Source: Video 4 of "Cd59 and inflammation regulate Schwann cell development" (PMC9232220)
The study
The authors ask what the gene cd59, which encodes a small membrane-anchored protein known for inhibiting complement, does in developing Schwann cells. They compare wild-type zebrafish with cd59 mutants made by CRISPR/Cas9.

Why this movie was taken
It is the mutant half of a pair; the preceding movie shows a wild-type fish over the same period. The fish carries the cd59 uva48 allele, a 15 bp deletion across a splice site. The sox10:tagrfp transgene puts TagRFP in the cytoplasm of sox10-expressing cells, including Schwann cells along the posterior lateral line nerve, the horizontal strand across the frame. Display is inverted: darker means more fluorescence. The authors note that pigment cells off the nerve are also Sox10-positive. Single panel; live, anaesthetised fish, spinning disc confocal z stacks, somites 11–13 (about 320 µm), one time point every 10 min from 54 to 75 hours post fertilization, played at 3 frames per second. Magenta arrows are author annotations. Scale bar 25 µm.

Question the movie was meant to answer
How do Schwann cells along this nerve behave over this period in a cd59 mutant, including whether, how often and until when they divide, compared with wild type?

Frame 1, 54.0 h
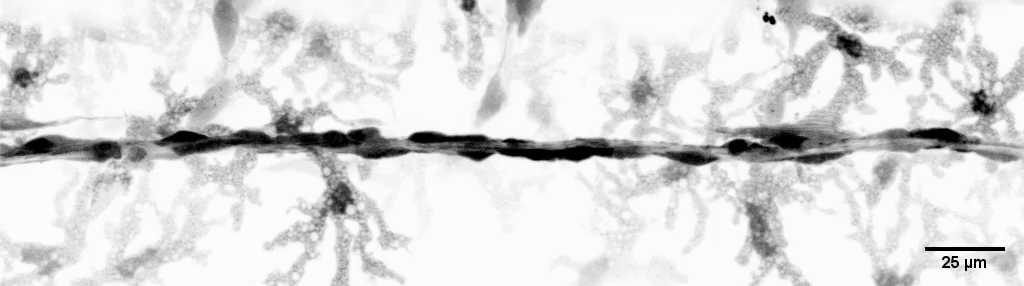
The posterior lateral line nerve carries sensory axons from the flank's hair-cell organs toward the hindbrain. Its axons are unlabelled here, but the Schwann cells around them are filled with cytoplasmic TagRFP. In zebrafish generally, these neural-crest-derived glia migrate out with the growing axons, then divide to match their number to the axons, sort them and begin myelinating at around two to three days. Proliferation normally declines as the cells differentiate. Cd59, a GPI-anchored protein, blocks assembly of complement's membrane attack pore; sublytic pores can drive proliferation in some cultured cells, so losing Cd59 might alter when Schwann cells leave the cell cycle. The movie tests this in the mutant.

At 54 h the nerve is already populated: spindle-shaped somata lie end to end or overlapping, joined by thin processes running along the axons, so loss of Cd59 has not prevented colonization of this stretch. Most cells are elongated, as expected in interphase. A few plumper bodies abut one another in the close-up, but one frame cannot separate recent daughters from crowded neighbours. The branched cells off the nerve are probably pigment cells, their cytoplasm punctured by TagRFP-excluding vesicles or pigment organelles; they should not be counted as glia.

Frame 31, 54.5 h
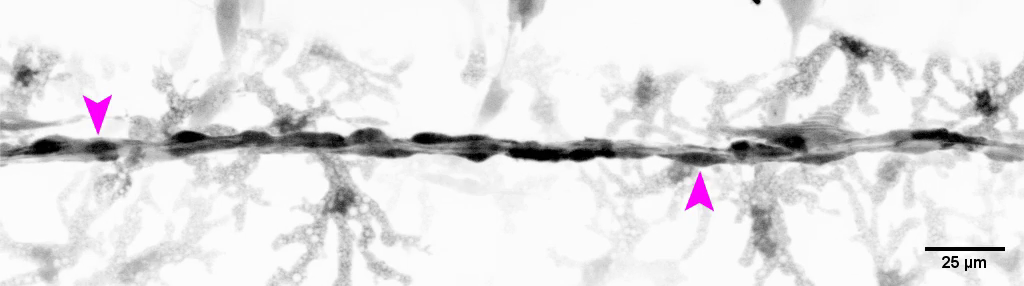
No Schwann cell completes a division in this half hour. The two cells the authors now mark are probably ones they follow into mitosis. The one between the first somata of the strand has drawn in from a blunt-ended body to a more compact oval, which could be early rounding, while the other is still a tapered spindle on the nerve's lower edge. In other cells, mitotic rounding comes from stiffening of the actomyosin cortex and rising internal pressure. Condensed chromosomes should exclude a cytoplasmic protein and leave a pale shape inside the cell; neither cell shows one, so neither can yet be called mitotic.

Unmarked glia are still reshaping. Near the far end of the strand, a strongly labelled cell flattens its domed middle and spreads its cytoplasm more evenly along the axons, while keeping a length of nearly 30 µm, so it redistributes its body rather than extending far. Mutant Schwann cells therefore still remodel along their axons. The crowded mid-nerve somata separate and merge only from frame to frame, which is not evidence of division.

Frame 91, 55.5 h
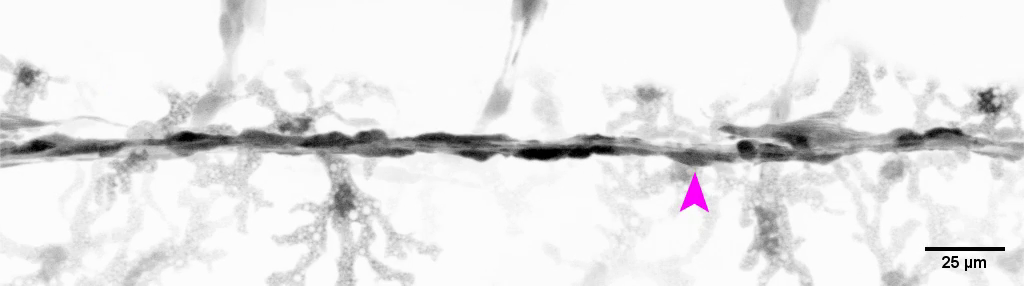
Two Schwann cells pass through mitosis within the same hour, so mutant glia on this nerve are still cycling at 55 h. The first marked cell, whose compaction at 54.5 h now reads as early rounding, becomes a sphere with a mottled, partly pale interior by 54.9 h and two abutting daughters by 55.0 h. By 55.2 h they have flattened back along the nerve. The second rounds at 54.9 h with a pale oblique band across it, is a full sphere at 55.0 h, turns irregular at 55.2 h and is elongated again by 55.4 h. The pale bands are probably condensed chromosomes excluding cytoplasmic TagRFP, so the reporter shows chromatin as a negative image and marks this second cell as mitotic too, although its daughters are not clearly resolved. Rounding probably gives the spindle room within the narrow nerve; rapid respreading then restores contact with axons.

A compact, round cell farther along stays round throughout without a pale band or a split, so roundness alone is not mitosis. These divisions alone do not show excess proliferation, since wild-type Schwann cells also divide at this age. Nearby, a probable pigment cell's branch fades as it retracts or leaves the imaged depth.

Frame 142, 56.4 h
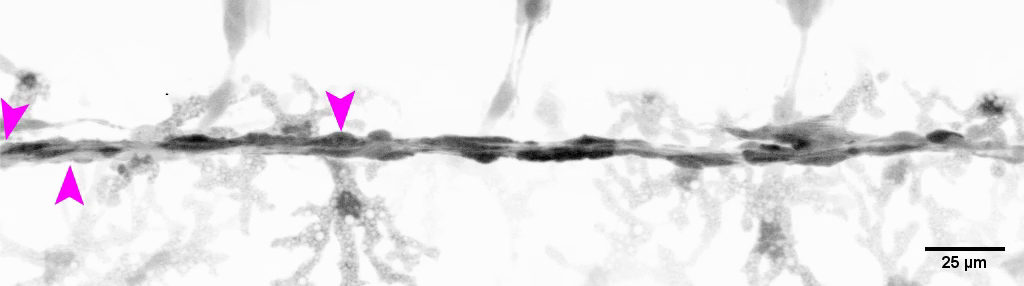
Another Schwann cell, and perhaps a second at the edge of the field, passes through mitosis, so proliferation in this mutant stretch is not confined to the pair near 55 h. The authors now follow three cells toward the other end of the nerve. The one on its lower side is plump at 55.9 h, a pale sphere wider than the nerve at 56.0 h and crossed by a paler band at 56.2 h, then flat by 56.4 h. That is the same quick rounding, chromosome band and respreading seen earlier, so it very probably divided, though two daughters are not clearly resolved. The cell cut by the edge of the field also shows a pale band at 56.2 h, which fits a metaphase plate, but too little of it is visible to be sure. The third swells into a dome on the nerve's upper side but keeps tapered ends, so it may be in early rounding and has not visibly divided.

The nearby bulging glia separate from one another without a clear spherical stage, more like sliding or reshaping than cytokinesis. The second cell marked earlier remains spread along the axons. Asynchronous timing suggests each cell enters mitosis individually; whether mutants divide more needs the wild-type count.

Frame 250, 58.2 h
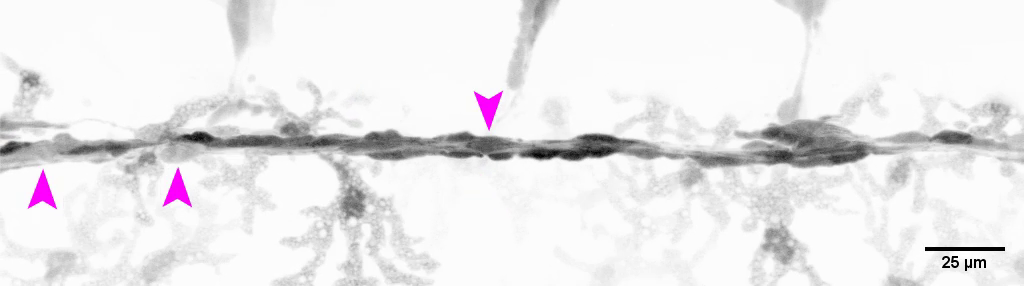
Two more mutant Schwann cells divide and two weakly labelled ones enter mitosis, extending the run past 58 h. The domed cell flagged at 56.4 h was indeed preparing to divide: it rounds around a pale interior at 56.5 h, is a row of dark cytoplasm broken by pale bands by 56.7 h, probably the chromosomes of two forming daughters, and by 57.0 h the glia there lie flat again. A mid-nerve cell bulges from the lower edge at 56.7–57.0 h, forms two rounded bodies along the nerve at 57.2 h, each crossed by a pale chromosomal band, and has respread by 57.6 h.

Of the two weakly labelled cells now marked, the one nearer the end of the field swells at 58.0 h with an oblique pale band, probably its metaphase plate, and is less distinct by 58.2 h, a probable division. The other has just swollen ventrally from a thin spindle. A third marked cell, near the recent mid-nerve division, is still smooth and undivided.

In the crowded cluster, a strongly labelled glial cell draws in one end as its other advances along the nerve, probably migrating along axons; separation of dark bodies there does not by itself show division.

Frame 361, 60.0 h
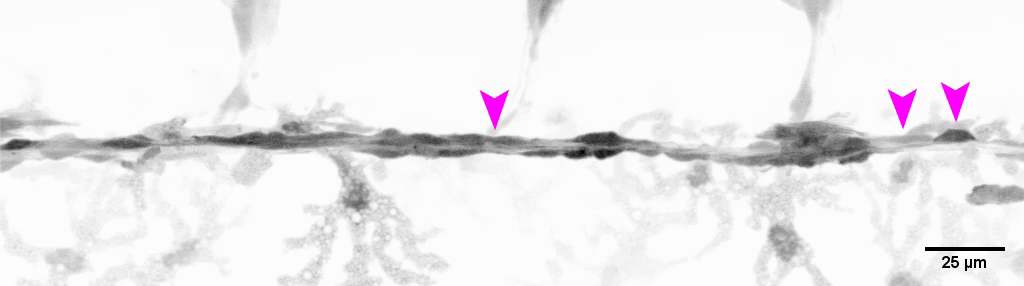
Schwann cell proliferation is at its densest so far: five mutant glia divide in about an hour, at separate places along the nerve. The weakly labelled cell already swollen at 58.2 h shows two pale bars at 58.4 h, probably separating chromosomes, and is two bodies with a cleft at 58.5 h. The mid-nerve cell, smooth at 58.2 h, turns mottled by 58.5 h, probably as the nuclear envelope breaks down and TagRFP mixes around condensing chromosomes, and by 58.7 h a cleft divides it. Its daughters flatten by 59.1 h and remain neighbours.

On either side of it, one glial cell rounds at 59.0 h and is a pair by 59.2 h; another draws off the nerve's lower edge into an oval with a pale band at 59.0 h, a sphere at 59.2 h and two bodies meeting at a cleft by 59.4 h. Near the far end, a weakly labelled cell clears around a pale interior at 59.4 h and is two abutting lobes, each pale inside, at 59.5 h. The domed, strongly labelled cell beside it, newly marked at 60.0 h, has not divided.

Glia flanking these cells remain elongated, so cell-cycle entry still looks individual rather than synchronized. The wild-type count is still needed to call this excessive.

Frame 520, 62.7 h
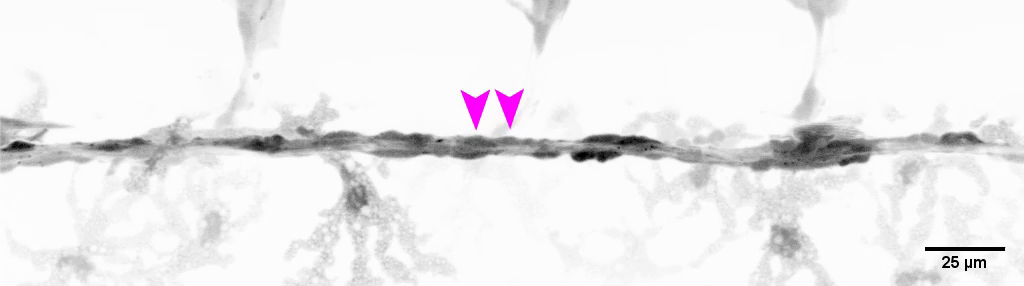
Mutant Schwann cells are still entering mitosis at nearly 62 h, now including one inside the crowded cluster. The domed cell that was undivided at 60.0 h rounds into a sphere at 60.5 h, is two adjoining lobes at 60.7 h, and lengthens along the axons from 60.9 h, a clear division. Next to the cluster, a weakly labelled cell swells from a lens into a sphere at 60.9 h, pulling away from the surrounding glia, and is two daughters with pale interiors at 61.1 h before flattening by 61.4 h.

In the cluster, a strongly labelled oval cell is split by a pale band at 61.6 h and becomes a sphere that the band still crosses at 61.7–61.9 h. Its two dark halves lie within one round outline, so they are probably cytoplasm on either side of the metaphase plate rather than finished daughters. By 62.3 h it has flattened among its neighbours, so it probably divided unresolved. This packed group therefore contains cycling cells as well as moving ones.

The mid-nerve cells now marked remain flat, so they show no clear mitosis. Rapid respreading suggests that dividing glia leave axon contact only briefly.

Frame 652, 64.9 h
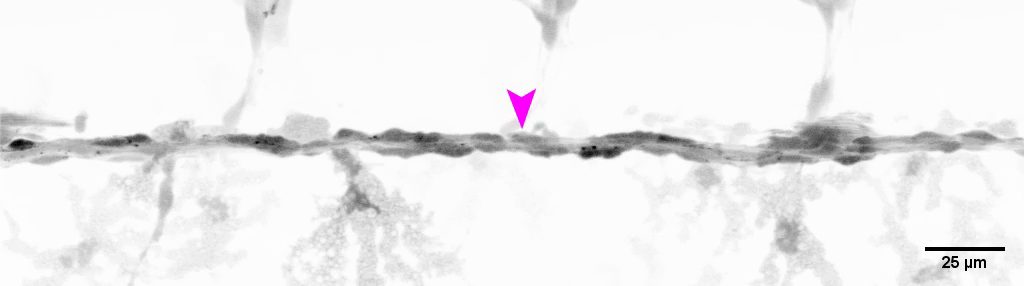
Mutant Schwann cells are still dividing at 64 h, with two clear mitoses less than an hour apart. The first of the two mid-nerve cells, flat at 62.7 h, rounds by 63.1 h with a pale interior, probably chromosomes excluding TagRFP. By 63.4–63.5 h it is two adjoining round bodies set obliquely across the nerve, each with a pale band, and by 63.8 h these have flattened. A weakly labelled cell nearer the first somata stays low until 63.5 h and is a sphere crossed by pale bands from 63.7 to 63.9 h, too early for a cleft and so probably its chromosomes. At 64.1–64.2 h it is two bodies joined at a narrow waist, which then flatten apart along the axons. The other marked mid-nerve cell is still undivided.

In the crowded cluster, glia slowly draw apart and leave pale gaps, without rounding, so this is probably sliding along axons rather than division. Near the far end, one of the pair left by the domed cell moves to the nerve's opposite edge around 64 h, so sister glia do not always stay side by side. Nearby, a probable pigment cell thickens a process away from the nerve.

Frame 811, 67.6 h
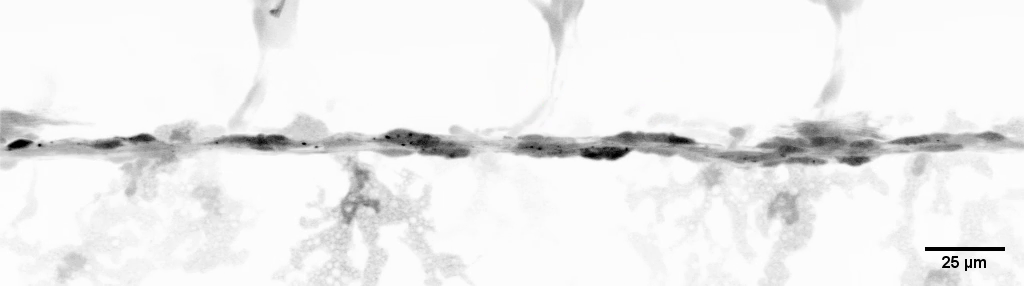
Mutant Schwann cells are still dividing past 67 h, with three mitoses in about an hour. A glial cell on the nerve's lower edge bulges into a sphere at 66.2–66.6 h with pale bands inside, leaves two low mounds at 66.7 h and has flattened by 67.2 h. A strongly labelled cell farther along rounds on the upper edge at 66.6 h, is crossed by a pale band at 66.7 h, and is two bodies, each with its own pale band, at 66.9 h before respreading by 67.2 h. This is the clearest of the three. Between them, the mid-nerve cell that was undivided at 64.9 h domes up by 66.9 h with a pale band that persists to 67.2 h, and is flat by 67.6 h; its daughters are not separated from overlapping glia, but the chromosome band makes mitosis very likely.

Beside the crowded cluster, a glial soma occupies a formerly thin stretch from 66.3 h without rounding, probably by sliding along axons. Off the nerve, a compact cell, probably a pigment-cell precursor, moves ventrally out of view, while another weakly labelled cell changes shape just above the nerve; neither should count as glial division.

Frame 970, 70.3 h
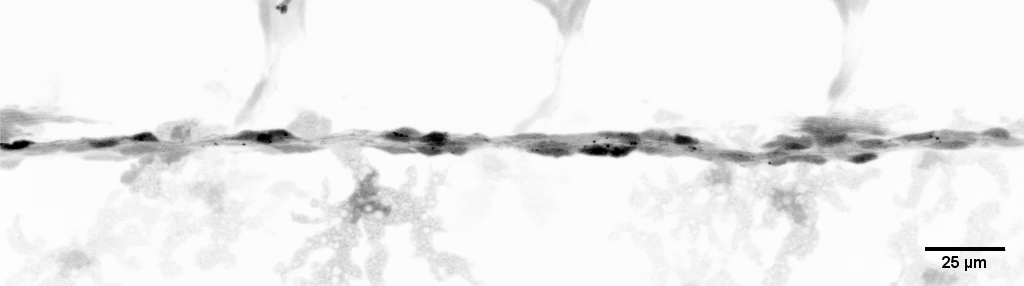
Schwann cells show no division over these 2.7 hours, the longest quiet stretch so far, which could mean that proliferation in the mutant is finally slowing as the glia differentiate. Earlier mitoses usually stayed rounded or banded for two or more of the ten-minute time points, and none of the time points here shows such a cell, so an exposed division is unlikely to have been missed; one hidden under overlapping glia could be. A lull in one 320 µm stretch does not prove cell-cycle exit.

The glia still rearrange. In the close-up, overlapping somata gradually draw apart: the upper cell shortens into a dome, its neighbour condenses into a compact, strongly labelled body, and a pale gap opens between them. With no spherical stage or cleft, this is probably sliding and reshaping along axons. TagRFP-dense puncta shift among these cells, probably vesicles or lysosomes holding the stable protein.

Off the nerve, the large probable pigment cell slowly redistributes its dense central cytoplasm. A weakly labelled cell slips ventrally out of view around 68.0 h, and a small rounded one lingers beside another pigment cell from about 68 to 70 h, waving a thin process; both are probably non-glial.

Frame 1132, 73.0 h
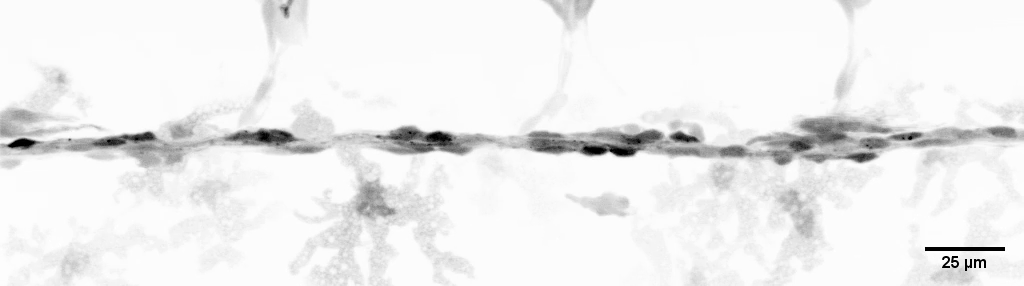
Schwann cells again show no division, so the quiet stretch now lasts more than five hours, from 67.6 to 73.0 h. No glial cell rounds or shows a pale chromosomal band at any ten-minute time point, which strengthens the idea that mutant glia are slowing or leaving the cell cycle as they differentiate, after dividing repeatedly until about 67 h. It is not proof, because overlapping cells could hide a mitosis and this reporter does not show differentiation.

The glia mostly hold their places and adjust their contacts. On the lower edge, two strongly labelled somata that abut at 70.3 h stand clearly apart by 72.5–73.0 h; without rounding or a pale chromosomal interior, they are probably existing neighbours sliding apart, not new daughters.

Off the nerve, other TagRFP-positive cells move far faster. From 70.8 to 73.0 h, elongated, irregular cells appear ventral to the nerve for a single time point or a few and are next seen tens of micrometres away. That speed and shape would suit crawling leukocytes better than glia or settled pigment cells, but several cells may be crossing and TagRFP cannot identify them. More slowly, weakly labelled cells gather and bulge along the nerve's dorsal side, and a beaded process reaches ventrally at 70.7–71.2 h.

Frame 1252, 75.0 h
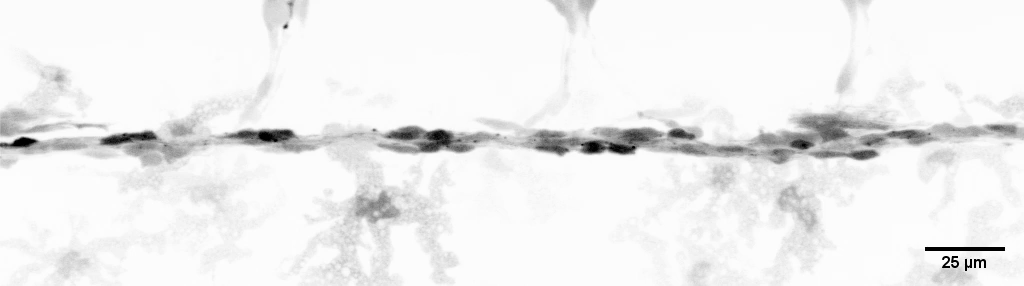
Schwann cells finish the movie without another division, so the lull after the last mitoses near 67 h lasts more than seven hours. Mutant glia therefore probably slow or leave the cell cycle by about three days, after some twenty clear or probable divisions in this stretch. Loss of Cd59 does not keep them dividing indefinitely. In the paired wild-type fish the authors also mark about twenty divisions over these hours, the last one not finished until about 71 h, so this pair shows neither more nor later division in the mutant after 54 h; one fish each cannot settle it. If sublytic complement pores alter proliferation, this reporter cannot show them, and no glial cell visibly lyses.

The two strongly labelled somata on the lower edge stay paired. Above them, a glial cell looks two-lobed at 73.7 h, then becomes one low body, so this is probably overlap and reshaping, not cytokinesis.

Off the nerve, the weakly labelled ventral cell leaves view by 73.3 h, and a rounded dorsal cell extends a process at 74.0 h, then flattens. Both are probably motile non-glial cells.

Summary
Schwann cells wrap and sort the posterior lateral line axons, and must match their number to those axons before differentiating. In this cd59 mutant, the glia already lined the nerve at 54 h as overlapping spindles. From about 55 to 67 h, individual cells rounded, usually showed pale bands inside (probably condensed chromosomes excluding TagRFP), and flattened back along the axons, most within about half an hour. Paired daughters were resolved in about thirteen of them, first at 55.0 h and last at 66.9 h; the densest run was five divisions between 58.4 and 59.5 h. They were scattered along the nerve, so cell-cycle entry looked individual. From 67.6 to 75 h the glia slid and reshaped without dividing, and by 75 h the nerve held many short, more distinct somata, consistent with added cells. The lull fits glia leaving the cell cycle, though no differentiation marker shows it. Loss of Cd59 prevented neither colonization nor rapid respreading, and no glial cell visibly lysed.

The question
Mostly, for this fish. Mutant Schwann cells divide repeatedly: about twenty marked mitoses in this 320 µm stretch, twelve before 60 h and eight between 60.5 and 67.4 h, none afterwards. About thirteen end in resolved daughters, six show rounding and a chromosome band without resolved daughters, and one is cut off by the field edge. Overlapping cells could still hide a division. The paired wild-type movie, read the same way, also has about twenty marked divisions, and its last cell stays round from about 70 to 71 h. So this pair does not show that mutants divide more, or later, after 54 h. The same paper's earlier pair, 48 to 55 h, does differ: about twelve marked divisions in the mutant against one in wild type. Any excess therefore probably falls before this movie begins. These are single fish, so the comparison needs scoring in several, and no movie shows complement causing the difference.

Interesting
Dividing glia stay in the nerve, and resolved daughters mostly lie along it, though the 63.4 h pair is oblique. Axons or neighbours may orient the spindle. Moderately sure of the placement, unsure of the cause. Test with a histone reporter plus labelled axons, measuring division angles after axon ablation.

The cell that divides mid-nerve at 67 h may be a daughter of the 58.7 h division, since the authors' arrow follows that spot continuously between them. If so, a mutant glial cell can cycle again in about eight and a half hours. The lineage is a guess, because flat glia overlap there. Test by photoconverting single Schwann cells and following their progeny.

TagRFP-dense puncta build up in glia from about 63 h. Wild-type glia gain them over the same hours, so they are not a sign of damage peculiar to the mutant; they could be lysosomes holding stable fluorescent protein. Sure they exist in both, unsure what they are or whether mutants have more, because brightness differs between the movies. Test with a lysosomal marker and matched imaging.

Tapered, TagRFP-positive structures recur dorsal to the nerve about 90 µm apart, near one per somite, and persist to 75 h; wild type has them too. They may be glia of the spinal nerves or dorsal root ganglia, so not all off-nerve signal need be pigment lineage. The spacing is clear; the identity is a guess. Test with neuronal and pigment-lineage reporters.

